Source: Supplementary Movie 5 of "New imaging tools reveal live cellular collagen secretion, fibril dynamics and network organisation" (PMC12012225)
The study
The authors tag the type I collagen α2 chain with the bright fluorescent protein mNeonGreen (mNG-Col1α2) and film its transport inside cultured human cells, its secretion and its assembly into fibrils outside them.

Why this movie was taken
It is the drug-treated half of a test of whether collagen carriers depend on microtubules; Movie 4 is the control. Live HT1080 fibrosarcoma cells transfected with mNG-Col1α2 were given colchicine, an inhibitor of microtubule polymerisation (5 µM, 2 h before imaging), with SiR-tubulin added for the last 30 min. Airyscan confocal, single merged panel. White: SiR-tubulin (tubulin label). Green: mNG-Col1α2. Yellow rings: objects detected by tracking software; red lines: their tracks. 60 frames, 412.88 ms apart (206.44 ms per channel), about 24 s in all. Scale bar 10 µm.

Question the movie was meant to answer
How do the tubulin label and the collagen carriers look and behave after colchicine treatment?

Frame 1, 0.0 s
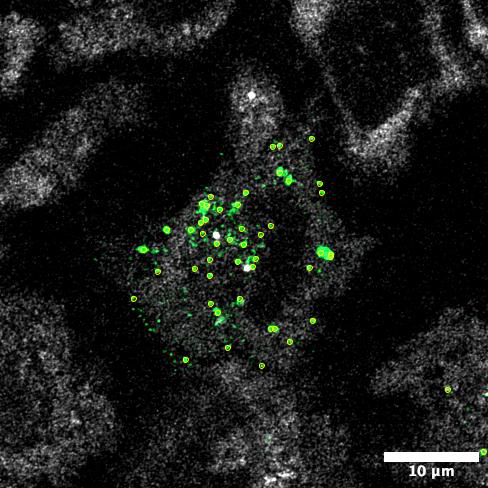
A human fibrosarcoma cell, transfected to make mNG-Col1α2, is handling tagged procollagen, while its neighbours show little or no tagged collagen and so are probably mostly untransfected. Procollagen normally folds in the ER, passes through the Golgi and leaves in carriers for the plasma membrane. In many cells, kinesin and dynein motors pull such carriers along microtubules in fast, directed runs, and microtubules also hold the Golgi together beside the nucleus. Colchicine binds free tubulin dimers and blocks their assembly, so the movie asks what carrier motion remains without these tracks.

The drug has already had two hours to act, and the array appears largely lost: SiR-tubulin fills the cytoplasm as a dim, grainy haze around the dark nucleus, with no resolvable filaments. Because this probe prefers polymer, the haze probably reflects weak binding or background. Two compact tubulin spots beside the nucleus could be centrosomes with resistant microtubule stubs, or probe aggregates.

Collagen is still abundant, as small puncta reaching the cell edge and larger bodies scattered around the nucleus, mostly to one side. That scatter would fit a dispersed Golgi, but ER or lysosomal collagen is possible without markers. No tracks exist yet, so motion cannot be judged.

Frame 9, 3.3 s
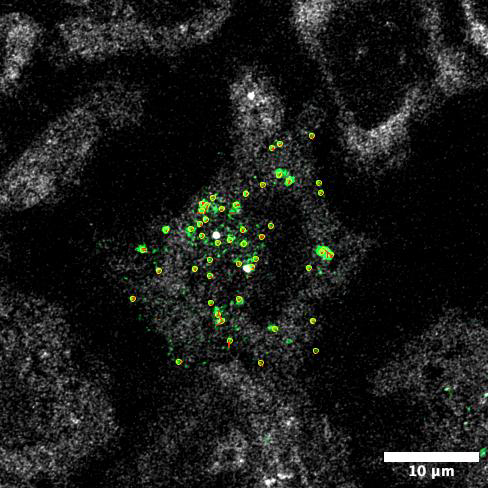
Over these 3.3 s the collagen carriers mostly jiggle in place, as expected for cargo without microtubule tracks. Most puncta end within about 0.3 µm of where they began, and their tracks are short, tangled stubs. The two most mobile lie near the lower cell margin. One creeps about 0.75 µm along the margin, only about 0.2 µm/s on average; the other shifts about 0.7 µm, slips back and returns, but its detection drops out twice, so one carrier may not account for all of it. Motor-driven carriers in other cells often run near 1 µm/s. What remains probably reflects crowded diffusion and cytoplasmic agitation, perhaps with some actin-based movement.

The large collagen bodies also hold their positions; zigzag tracks inside them probably come from the tracker switching between bright points in one object. Small edge puncta come and go between frames, which could be focus loss, fast movement or secretion.

SiR-tubulin still resolves no filaments in this cell, and its two perinuclear spots stay fixed, fitting either centrosomes or aggregates. A neighbour above is less still: the faint rounded lobe beyond its bright rim has lost about a quarter of its tubulin signal, as if it were thinning, retracting or leaving the focal plane.

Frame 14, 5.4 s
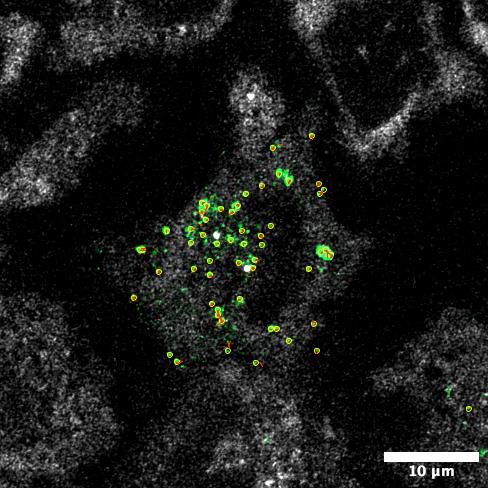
The collagen carriers still make no sustained directed runs, so cargo without a visible microtubule network remains largely confined. Over these 2.1 s, nearly all linked puncta shift by less than 0.3 µm, and the larger collagen bodies keep their places, probably held by crowded cytoplasm and neighbouring membranes. The apparent exception is near the lower cell margin, where a tracked punctum ends about 1 µm farther outward. However, two puncta are present there together at 4.5 s, and detection drops out at other moments, so the tracker may have joined different carriers.

The clearest movement belongs to the neighbour above: the lobe beyond its rim keeps emptying, to about a third of its starting tubulin signal, and most of its margin pulls back by about 1-2 µm. A retracting bleb would look like this. In endothelial cells, colchicine causes contraction and blebbing, and for a related microtubule-depolymerising drug this ran through GEF-H1 and Rho/ROCK signalling (PMC7339229), so loss of microtubules could be driving it here. Blebs usually take 1-2 minutes to retract (PMC4632591), so a lobe leaving the focal plane remains possible. The collagen-expressing cell shows no comparable retraction.

Its SiR-tubulin still shows diffuse haze and two stationary perinuclear spots, with no sign of filament regrowth.

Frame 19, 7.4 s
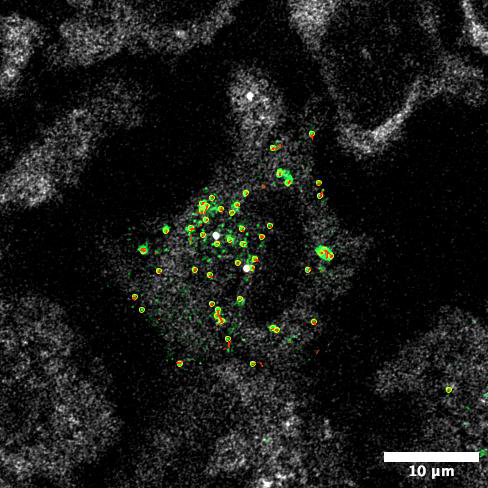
The collagen carriers remain confined, and still no punctum makes a sustained run in one direction. Over these 2 s, most tracked puncta around the nucleus and at the cell edge end within about 0.3 µm of where they began, little more than their frame-to-frame jiggle, which fits cargo held in crowded cytoplasm without long microtubule tracks.

The apparent outward step near the lower margin is now less convincing: detection disappears there from 5.8 to 7.0 s, then a punctum is picked up about 1.2 µm farther inward. This could be one carrier returning, but separate carriers joined across the gap are at least as likely. Another punctum below the nucleus loses its detection while diffuse collagen signal remains nearby, so its loss suggests defocus or dimming rather than secretion.

The larger collagen bodies hold their places. The neighbour's lobe is nearly gone by 7.4 s, with its margin about 2-3 µm back from the start, so that retraction took only a few seconds. The collagen-expressing cell shows no filament regrowth, and its two perinuclear tubulin spots, about 4.6 µm apart, stay fixed with many collagen puncta around them. That fits Golgi remnants near separated centrosomes, but neither identity is shown.

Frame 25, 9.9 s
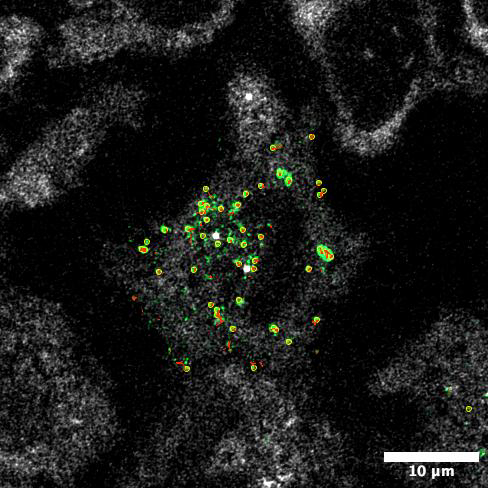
Most collagen carriers stay confined, but one at the lower margin, on the Golgi-like side of the cell, now gives the best evidence so far for real displacement. It is detected in every frame and shifts about 0.9 µm along the cell edge, mostly from 7.8 to 8.7 s at roughly 0.7 µm/s, then nearly stalls. A short push from cortical actin or a surviving microtubule could do this, but so could a lucky diffusive excursion or edge movement; one brief step does not show motor transport.

Other apparent jumps are weaker. Below the nucleus, two puncta are detected together at 8.3 and 8.7 s, but they lie about 2 µm apart and the inner one sits beyond the earlier back-and-forth track, so they do not settle whether carriers were exchanged there. A 1 µm jump beside the perinuclear cluster occurs in a single interval at the end, so it may be a linking error.

The large collagen bodies and both tubulin spots stay put, and SiR-tubulin reveals no filaments in this cell that could serve as tracks. The neighbour above does reveal one candidate: from about 8.7 s a short, straight tubulin streak, a little over 1 µm long, shows beside its nucleus where a rounder spot lay earlier. It could be a drug-resistant microtubule or bundle turning into the focal plane, or a fold of the nuclear envelope.

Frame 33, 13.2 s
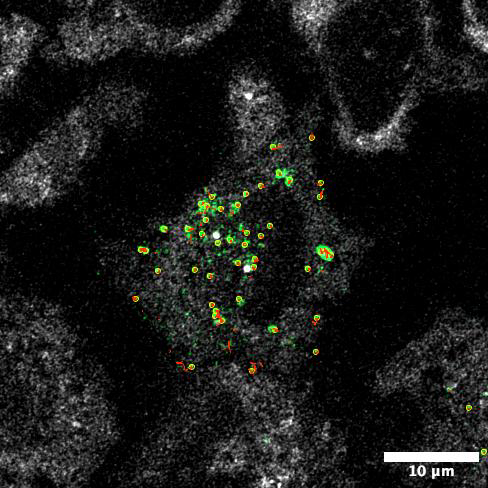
The collagen carriers stay caged, and the one that seemed to break free has not kept going. The punctum at the lower margin creeps only about another 0.5 µm in 3.3 s, under a quarter of its earlier burst speed. Its detection drops out at 11.1 s, and at 12.0 s a second punctum appears about 1.3 µm away, near where the track began. I therefore trust its earlier step less: a brief push remains possible, but carriers swapped by the tracker could also explain it.

The 1 µm jump beside the perinuclear cluster has also been undone. The detection is back near its starting place, which fits either a linking error or a short excursion and return.

Most other puncta, including those close to the two tubulin spots, remain within a few tenths of a micrometre, so crowding or tethering still dominates their motion. The large collagen bodies and tubulin spots hold position, and the cytoplasmic SiR-tubulin haze shows no filament regrowth. In the neighbour above, the tubulin streak beside the nucleus now spans about 1.6 µm. Tilting into the focal plane could lengthen it as well as growth, so it is not evidence that microtubules are reassembling.

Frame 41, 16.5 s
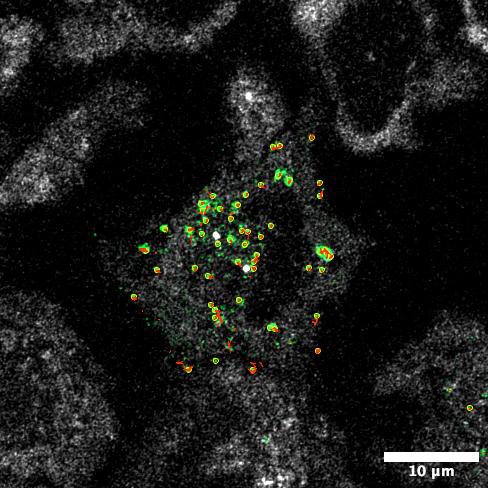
The cell still holds its collagen carriers in place, and the lower-margin punctum I once thought had escaped has slipped back about 0.4 µm. At 13.6 s two puncta are detected there together, about 0.9 µm apart, which strengthens the case that its earlier burst joined different carriers. Near the upper margin, two puncta about 0.7 µm apart have been detected side by side on and off since the start, so back-and-forth tracks there probably also mix carriers.

Below the nucleus, detections about 1 µm apart at 15.3 and 16.1 s could be taken for a fast outward push. However, at 15.7 s the inner punctum is still in place while two others lie farther outward, so these are separate carriers coming in and out of detection rather than one carrier running.

Other puncta and the large collagen bodies barely shift. SiR-tubulin shows no filament regrowth in this cell, and both perinuclear spots hold still. A neighbouring cell at the lower edge contains a cluster of several bright tubulin spots, so compact SiR-tubulin signal alone cannot identify centrosomes. The neighbour above that retracted its lobe now pushes one flank of its margin out again by about 1 µm, so its cortex remains active while the carriers in the collagen-expressing cell stay caged.

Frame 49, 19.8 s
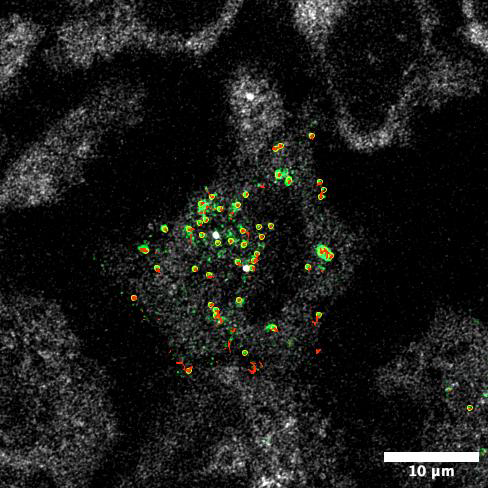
The collagen carriers remain caged, and by nearly 20 s none has shown a convincing microtubule-like run. The punctum at the lower margin that I followed earlier shifts only about 0.2 µm in 3.3 s. Below the nucleus, the inner of the separate puncta seen at 15.7 s is detected in every frame from 16.9 to 19.4 s and stays almost in place, then is lost.

Several faint puncta at the cell edge also drop out. Exocytosis is possible, but no burst or spreading of mNG-Col1α2 accompanies the losses, so defocus or falling below the detection threshold is at least as likely. At 19.8 s a punctum appears roughly 1.4 µm inward from where another was last detected at 19.4 s. With no track joining them, it is probably a separate carrier.

The large collagen bodies and both perinuclear tubulin spots hold still, and SiR-tubulin resolves no new filaments in this cell, so the confinement persists alongside apparent microtubule loss. The neighbour's streak beside its nucleus is now about 2 µm long and straight, which keeps a resistant microtubule or bundle plausible there.

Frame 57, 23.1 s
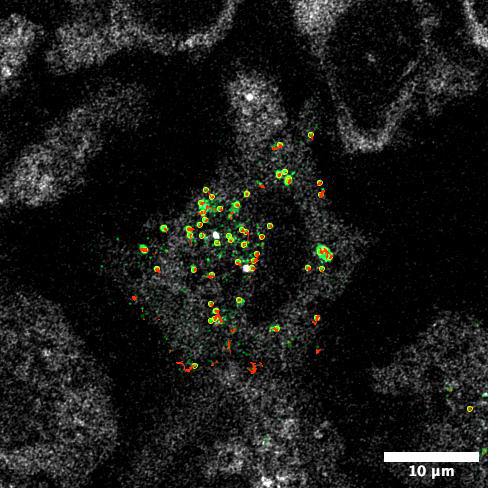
The collagen carriers stay mostly caged through these 3.3 s, with one late exception at the lower margin. The punctum I have been following there holds still until 21.9 s, then slides about 0.6 µm along the cell edge in 1.2 s, roughly 0.5 µm/s. Actin, a surviving microtubule or a moving edge could push it, but a swap of carriers is possible, and the step is too short to show processive transport. A separate punctum, about 2 µm or a little more away, is detected from 21.5 to 22.3 s and then is not. A punctum had been picked up at nearly the same place around 16.5-17.3 s, so it may simply be hovering near the detection limit.

Near the collagen body below the nucleus, a bright point appears about 1 µm away at 21.1 and 21.5 s, then is gone; budding is possible, but so is a carrier crossing the focal plane.

Most puncta, the large bodies and both tubulin spots hold position, and SiR-tubulin shows no filament regrowth in this cell. Apparent microtubule loss thus coincides with confined cargo, but attributing that confinement to colchicine requires comparison with the untreated control.

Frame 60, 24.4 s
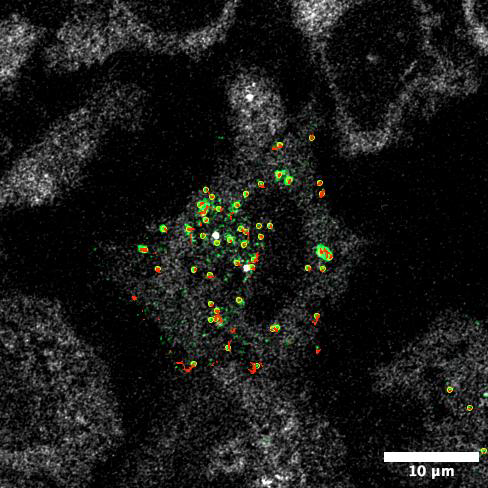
The drug-treated cell ends the movie with its collagen carriers still confined. The late slide along the lower margin does not continue: that punctum slips back about 0.4 µm by 23.9 s and ends about 0.25 µm from where it was at 23.1 s, so whatever displaced it gave no sustained transport.

Carrier losses also look less like secretion now. The punctum below the nucleus, undetected at 23.1 s, is found again on its old track from 23.5 s. Another at the lower margin is detected at 23.5 s, missing at 23.9 s and back in nearly the same place at 24.4 s. Drifting through the focal plane or hovering near the detection threshold explains this better than exocytosis.

The large collagen bodies and both perinuclear tubulin spots stay fixed, and SiR-tubulin still shows only haze in this cell. The neighbour above still has its faint, straight tubulin streak, about 2 µm long, beside its nucleus. If it is a surviving microtubule or bundle, colchicine has not removed every filament from every cell, and sparse ones too dim to see could remain in the collagen-expressing cell.

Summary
Procollagen normally passes from the ER through the Golgi into carriers bound for the plasma membrane, and secreted cargo generally makes the last step along microtubule tracks (PMC6605799). In this colchicine-treated cell, SiR-tubulin resolves no filaments from 0 to 24.4 s, only haze and two fixed perinuclear spots.

mNG-Col1α2 remains abundant in puncta and larger bodies. Over a track's whole length, the typical punctum strays at most about 0.25 µm from where it began, and its spread grows much more slowly than free diffusion would predict, so carriers look caged. The exceptions lie mainly near the lower margin: one punctum shifts about 0.9 µm by 9.9 s, mostly between 7.8 and 8.7 s, then slides about 0.6 µm after 21.9 s before slipping back. Nearby puncta may have been swapped by the tracker, so neither step shows motor transport.

Some lost detections return, as below the nucleus at 23.5 s, so disappearance alone does not show secretion. Crowding or tethering probably dominates carrier motion, with occasional pushes near the cortex. Meanwhile a neighbour empties and pulls in a lobe of its margin by about 2-3 µm, mostly from 3 to 7.5 s, so the treated field is not simply inert.

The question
After colchicine, the collagen-expressing cell shows diffuse tubulin label without resolvable filaments, and its collagen carriers mostly jiggle in place. The movie answers this descriptive question clearly: 0.0 s shows the haze, and 5.4, 13.2 and 24.4 s show short, tangled tracks and large bodies that hold position. It agrees with the authors' own description of Movie 5: no intact microtubules visible and stationary carriers.

It only partly answers whether carriers depend on microtubules. The paper's control, Movie 4, shows a dense radial microtubule array, with collagen tracks several micrometres long along it within about 5 s, so the contrast strongly fits that dependence. Neither movie includes a drug washout, and these are single cells. Dim SiR-tubulin could hide sparse microtubules, and the 0.41 s interval and single focal plane could miss fast or out-of-plane runs. Secretion cannot be judged. The movie's assignment to this treatment and cell line is inferred from file order and appearance.

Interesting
1. The cell keeps two compact tubulin spots about 4.6 µm apart, nearly motionless among collagen puncta. They could be separated centrosomes with resistant stubs, or probe aggregates. In the paper's Movie 11, described as treated Saos-2 cells, one bright spot keeps a sparse aster, but bright specks also lie outside the cells, so both readings have precedent. Confidence is high in their stability and low in their identity; pericentrin and acetylated-tubulin staining would test both.

2. A collagen body about 2 µm long persists across the nucleus from the main collagen cluster. It could be a dispersed Golgi fragment, ER-retained procollagen or a lysosome. Its persistence is clear, but its identity is unknown. GM130, Sec31 and LAMP1 labelling, with imaging before and after the drug, would separate these and show whether colchicine caused it.

3. Carriers at the lower margin seem to shift farther than the others: their furthest excursions are about 0.8 µm against 0.25 µm. Cortical actin could push them, or perinuclear membranes could tether the others. Confidence is low to moderate because only four tracks lie there and they may join different carriers. Faster volumetric imaging with an actin marker, with and without latrunculin, would test this.

4. A neighbour pulls in a lobe within seconds, and a straight tubulin streak beside its nucleus shows from about 8.7 s. Colchicine causes contraction and blebbing in endothelial cells (PMC7339229), so the lobe may be a retracting bleb, but a move out of the focal plane is not excluded. Confidence is high in the change and low in its cause; a membrane marker in three dimensions, with and without a ROCK inhibitor, would test it.

